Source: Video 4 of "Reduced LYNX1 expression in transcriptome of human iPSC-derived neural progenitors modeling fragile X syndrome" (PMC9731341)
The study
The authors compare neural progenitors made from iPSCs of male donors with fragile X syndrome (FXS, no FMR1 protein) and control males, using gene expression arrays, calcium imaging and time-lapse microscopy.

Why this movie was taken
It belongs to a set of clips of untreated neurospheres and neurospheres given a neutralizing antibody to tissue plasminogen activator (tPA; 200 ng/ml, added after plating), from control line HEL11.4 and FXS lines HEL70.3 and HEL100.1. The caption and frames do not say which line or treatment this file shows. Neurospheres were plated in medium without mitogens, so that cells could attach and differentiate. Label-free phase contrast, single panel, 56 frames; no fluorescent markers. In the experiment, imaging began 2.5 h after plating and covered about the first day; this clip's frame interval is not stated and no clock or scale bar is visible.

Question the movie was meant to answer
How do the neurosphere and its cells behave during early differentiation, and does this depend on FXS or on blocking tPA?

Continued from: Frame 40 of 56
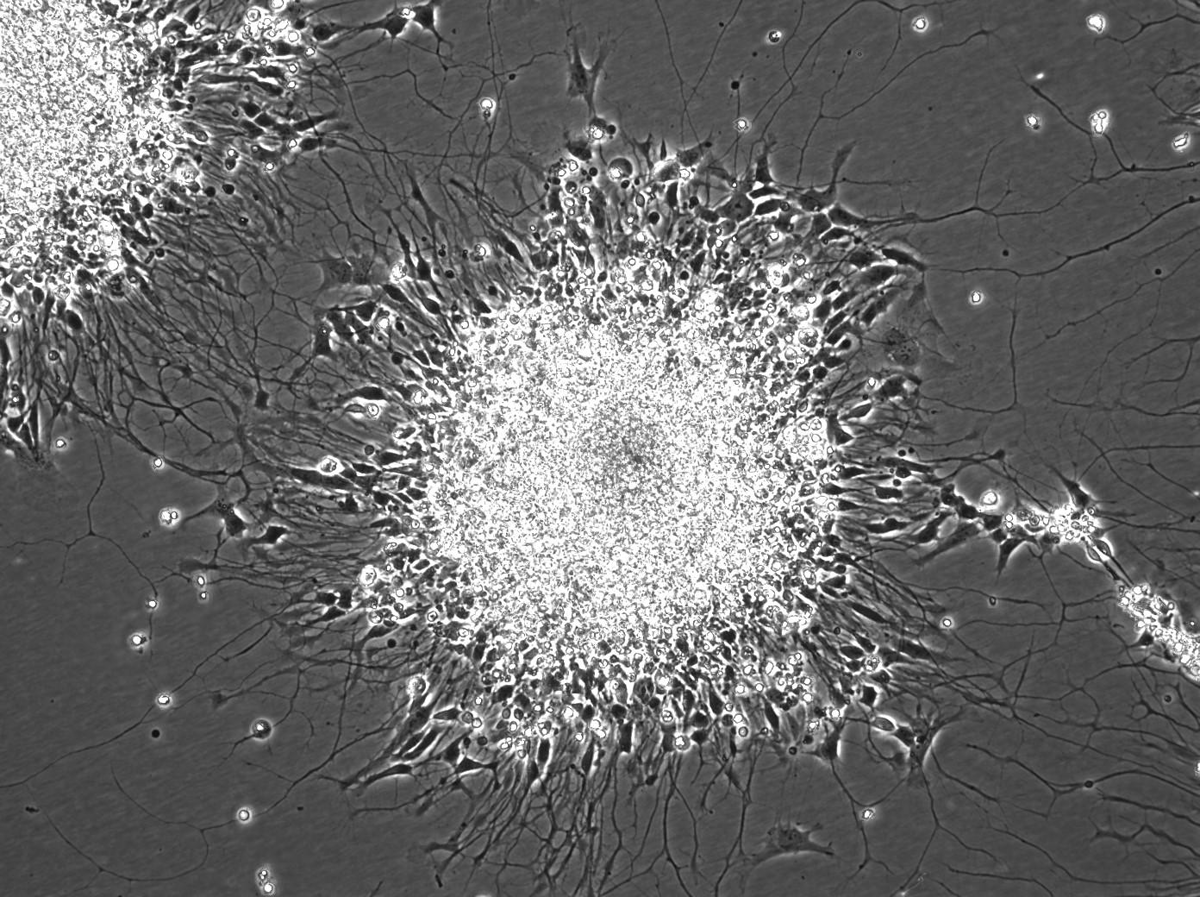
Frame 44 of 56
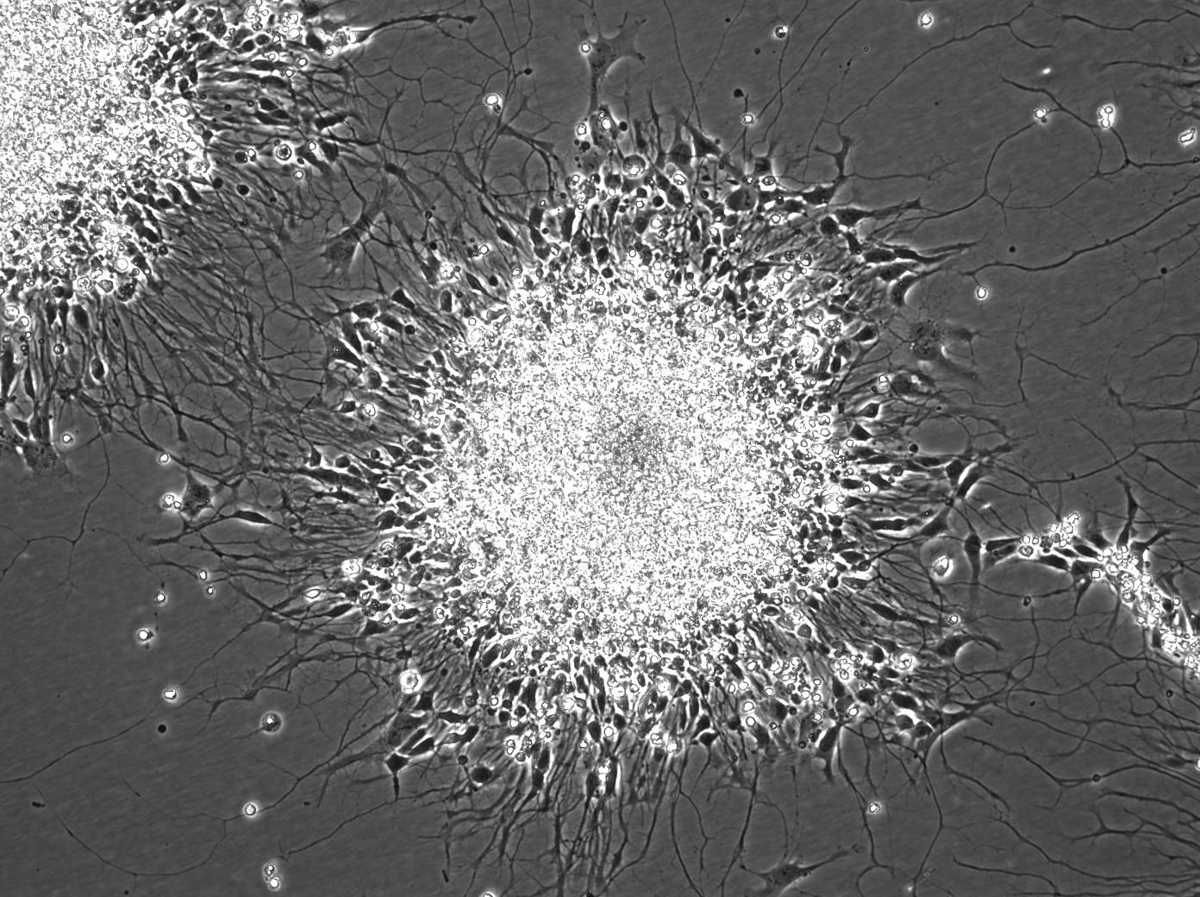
The chain is now being pulled toward the larger aggregate, which is winning the cluster from the sphere. After frame 41 the cluster stretched along the bridge axis, and by frame 42 its cells had closed the gap to the aggregate, replacing the thin strand with a continuous band. The sphere's leaders still met it in frame 43, but by frame 44 a gap has opened there, crossed only by fine processes, and the nearest chain cell lies across the axis. Unequal actomyosin tension through cell-cell contacts probably explains this, with the weaker junction giving way. The refractile cell left its place on the chain by frame 41; one seen near the junction from frame 42 may be the same cell.

The flat sister cells left by the earlier division stayed together beside the rim through frame 43, then abruptly stretched into one long body pointing toward the upper sphere, too closely apposed to separate. The multipolar outlier farther out stayed linked to this sphere's rim. The flattened cell beyond the opposite rim has also become a spindle again, supporting reversible polarity. The core shows no clear shrinkage.

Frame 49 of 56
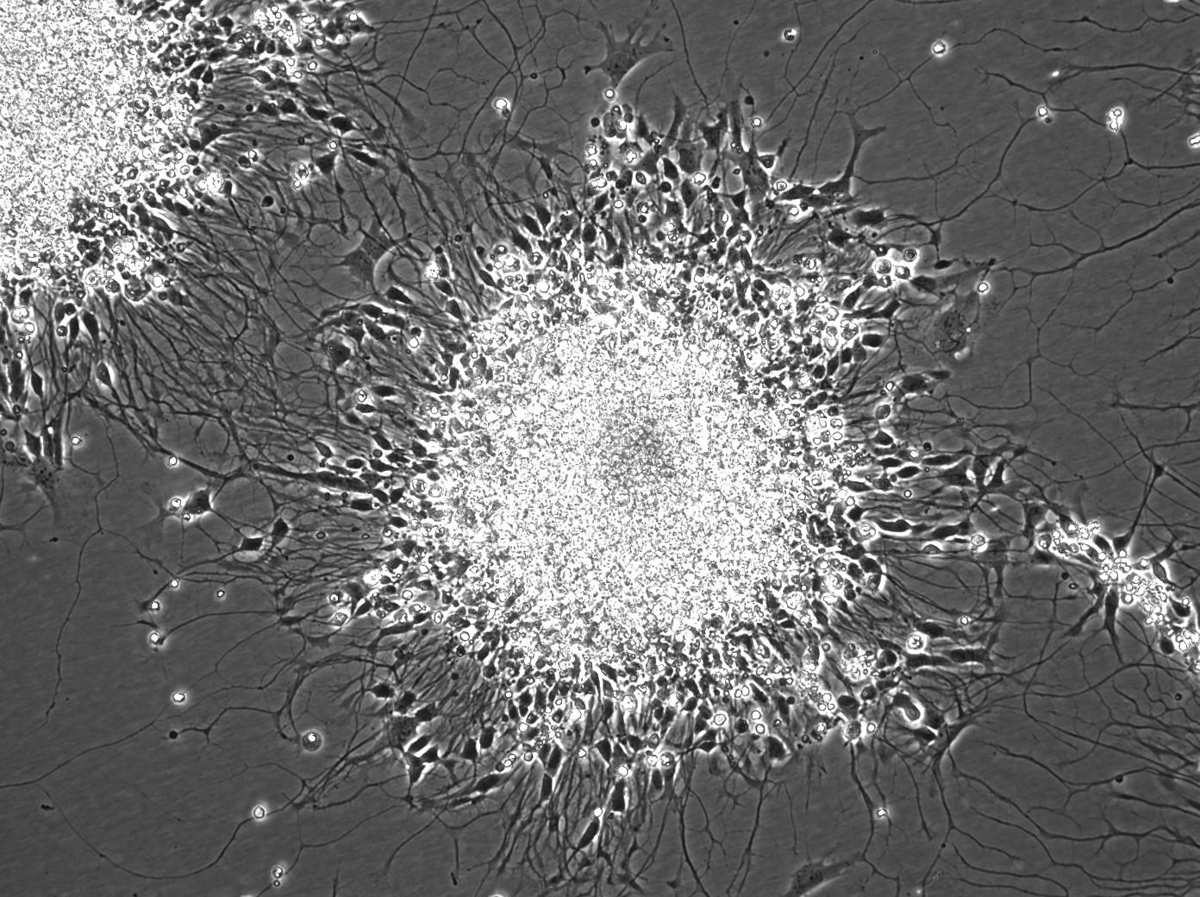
A thick radial strand at this sphere's rim now runs nearly straight into the neurites spanning the gap to the upper sphere, forming one continuous cable. The strand was already thick before frame 44; what changed is that its outer part straightened into the gap from about frame 46. Neurites may be adhering along their shafts, perhaps through L1 or NCAM, while pulls from both ends straighten them. In cultured olfactory axons, adhesion favours such zippering and tension opposes it (PMC5478281). Just below the cable, a second spindle crawled out from the rim side in frames 45-47 and reached the one already there, so this was an arrival, not a division.

The break with the small cluster was less final than I suggested. The chain's near end drew back toward the aggregate, but by frames 48-49 the sphere's leaders had advanced and nearly closed the gap, although firm contact is unclear.

The flat sister pair facing the upper sphere stayed elongated through frame 47, then shortened and flattened beside this sphere's rim, another polarity reversal. The outlier ahead of the top rim lost its thick trailing link in frame 46, as if its rear adhesion had released, but had a tail toward the rim again by frame 48. The core shows no clear shrinkage.

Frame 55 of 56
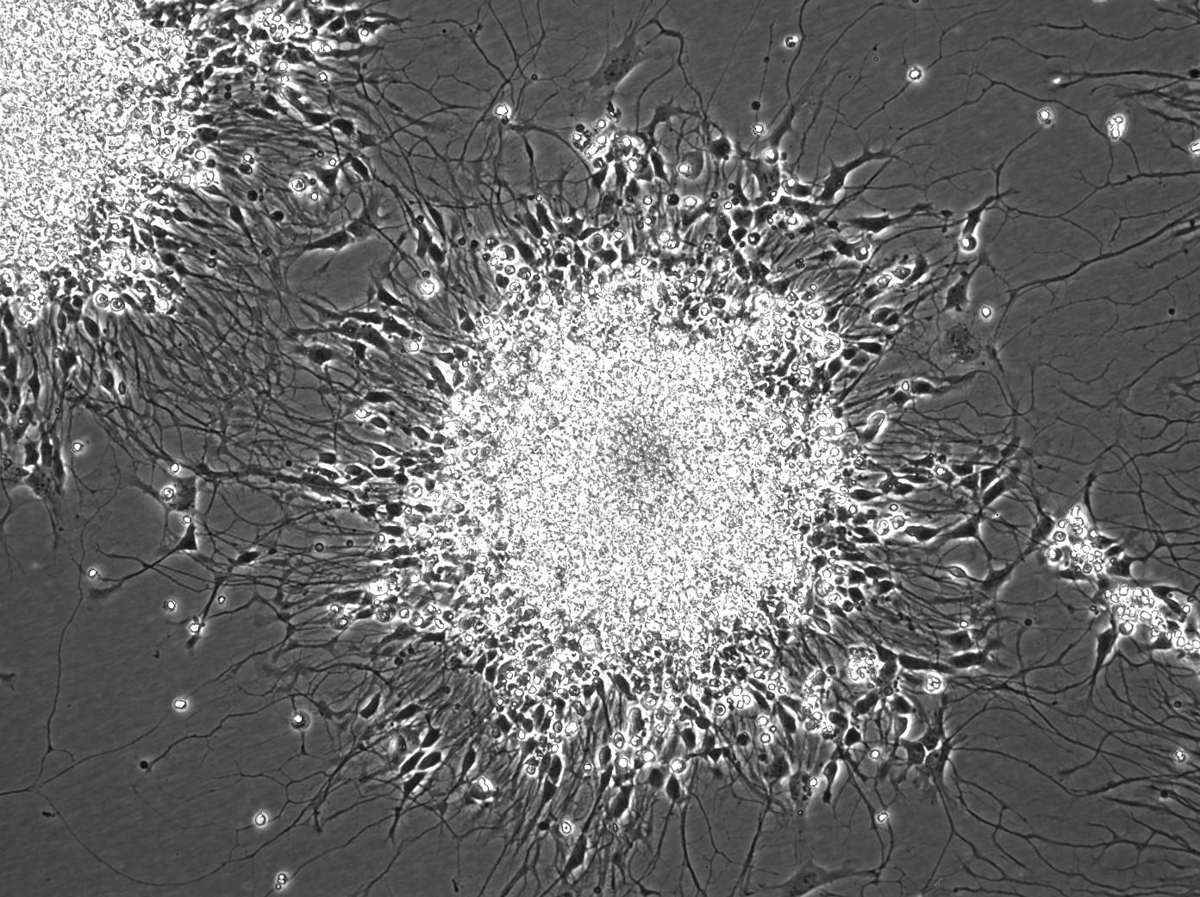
Outward migration continues mostly as brief escapes by individual progenitors. At the rim facing away from the upper sphere, a compact cell stretched into a spindle around frame 53 and, by frame 55, probably lies beyond the crown, where long neurites meet, with a second dark cell behind it. This speed suggests a burst of soma movement along a leading process. Nearby, a cell rounded in frame 52 and was a spindle again in the next frame; mitosis is possible, but no daughters are clear. Below the cable, one of the two spindles left its partner in frame 55 and moved up beside the flat cell there.

The small cluster has condensed into two refractile knots from about frame 52 while hardly moving. Flat cells still nearly spanned the gap to the sphere through frame 54, then thinned, leaving mainly fine fibres by frame 55. Cohesion within the cluster probably outcompetes that weak junction.

The cable keeps its outer course, but its part nearest the rim has thinned and frayed by frame 55, so bundling may be partly reversible. The sister pair facing the upper sphere turned through several shapes, then elongated toward that sphere in frame 55. The core shows no clear shrinkage.

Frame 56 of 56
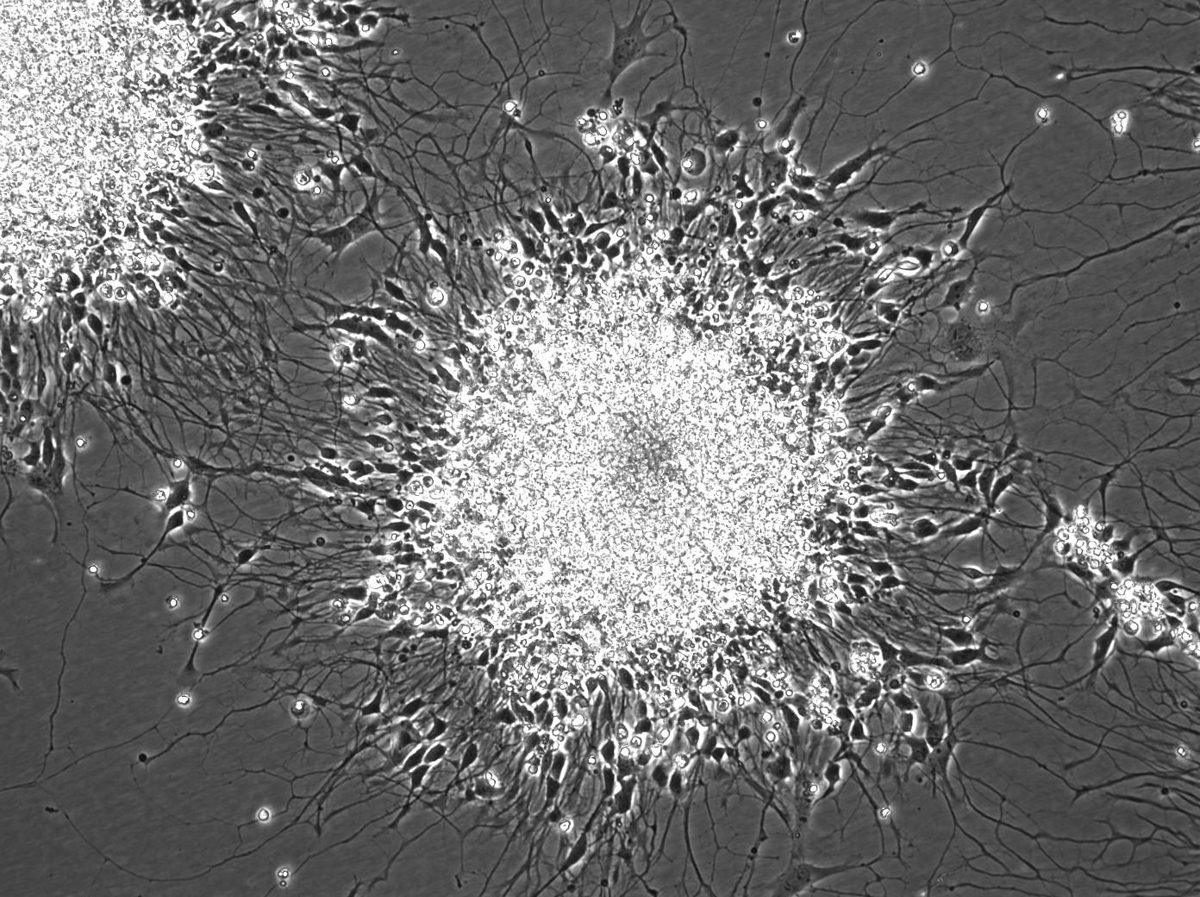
A progenitor leader at the upper rim, on the side away from the upper sphere, has drawn its cell body forward into its leading process. The process was forked and thin in front of the soma, and now a long spindle fills much of its length. This is the "process first, soma second" pattern seen earlier, probably driven by microtubule and actomyosin forces that move the nucleus.

Other cells still switch polarity. The flat sister pair facing the upper sphere has broadened again, so its last elongation did not persist. Below the cable, the flat cell has narrowed next to the spindle that came up beside it, while that spindle's former partner lies apart. The recent escapee remains outside the crown and has slimmed. The small cluster's knots stay separated from the sphere's leaders, joined mainly by fine fibres.

By the end, a wide crown and neurite network surround a core without clear shrinkage, so emigration has drawn on only part of the sphere. With line and treatment unknown, the clip alone cannot show an FXS or tPA effect.

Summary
The neurosphere works as a cohesive reservoir. Rim progenitors grip the substrate, extend processes and then move their cell bodies outward, probably by integrin adhesion and actomyosin pulling, while core cells stay bound together. In frame 1 the sphere had only a short crown. By frame 8 cell bodies lay several deep, and thin processes, lengthening since frames 2-4, had outrun them. By frame 15 neurites growing from both sides bridged the gap to the upper sphere, and by frame 22 leaders were breaking away from the crown. From about frame 28 movement was stop-and-go: cells elongated, rounded, became multipolar and re-extended. One lone leader instead rounded by frame 27 and never re-extended, so it probably died. The sphere's emigrating file joined the small cluster by frame 26, formed a chain by frame 40, lost close contact at frame 44, nearly regained it from frames 48-49, and was linked mainly by fine fibres by frame 55. By frame 56 a wide crown and dense process network surrounded a core that had not shrunk; its bright zone was about a third larger in area, partly because refractile cells sit at its edge. Process growth and emigration are visible; neuronal or glial identity is not.

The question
This movie answers the question partly. It shows clearly how one neurosphere behaves: attachment and early spreading (frame 1), rapid process growth ahead of cell bodies (frames 2-22), then reversible individual and chain migration (frames 22-56). It does not show whether FXS or tPA blockade changes this, because line and treatment are unknown. Two other clips of the set also show a widening crown around a persistent core, but their lines and treatments are equally unidentified here, so they are no control; nor is the upper sphere, which shares the dish. Frame interval and scale are also missing, so absolute speeds cannot be given. The contacts with neighbours mean this sphere's migration is not fully independent. Identified, matched clips, with leader distance and process length measured, are needed.

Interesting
First, the small cluster joined the sphere's file, then was drawn toward the larger aggregate and separated (frames 26-56). This could be a tug-of-war in which cohesion and contractility decide where cells go. The sequence is clear; the mechanism is a guess. Laser-cutting the bridge, or inhibiting myosin II or N-cadherin, would test it.

Second, a flat cell beside the crown rounded in frame 22, became a doublet in frame 23, and left two flat sister cells that stayed side by side and could be told apart through frame 43. Some emigrating cells still divide after mitogen withdrawal; I am confident for this cell, not about how common it is. Human fetal neurosphere cells also keep Ki-67 a day after plating without growth factors (PMC8915868). EdU labelling with SOX2 and doublecortin staining would show which cells cycle.

Third, a strand at the rim facing the upper sphere thickened about twofold by frames 34-36, lined up with the neurites across the gap by frame 49, and frayed near the rim by frame 55. Bundling may be reversible; in olfactory axons, adhesion favours zippering and tension opposes it (PMC5478281). Confidence is low, since overlapping fibres or a cell body can mimic a cable. Live membrane labelling with L1 or NCAM blockade would test it.

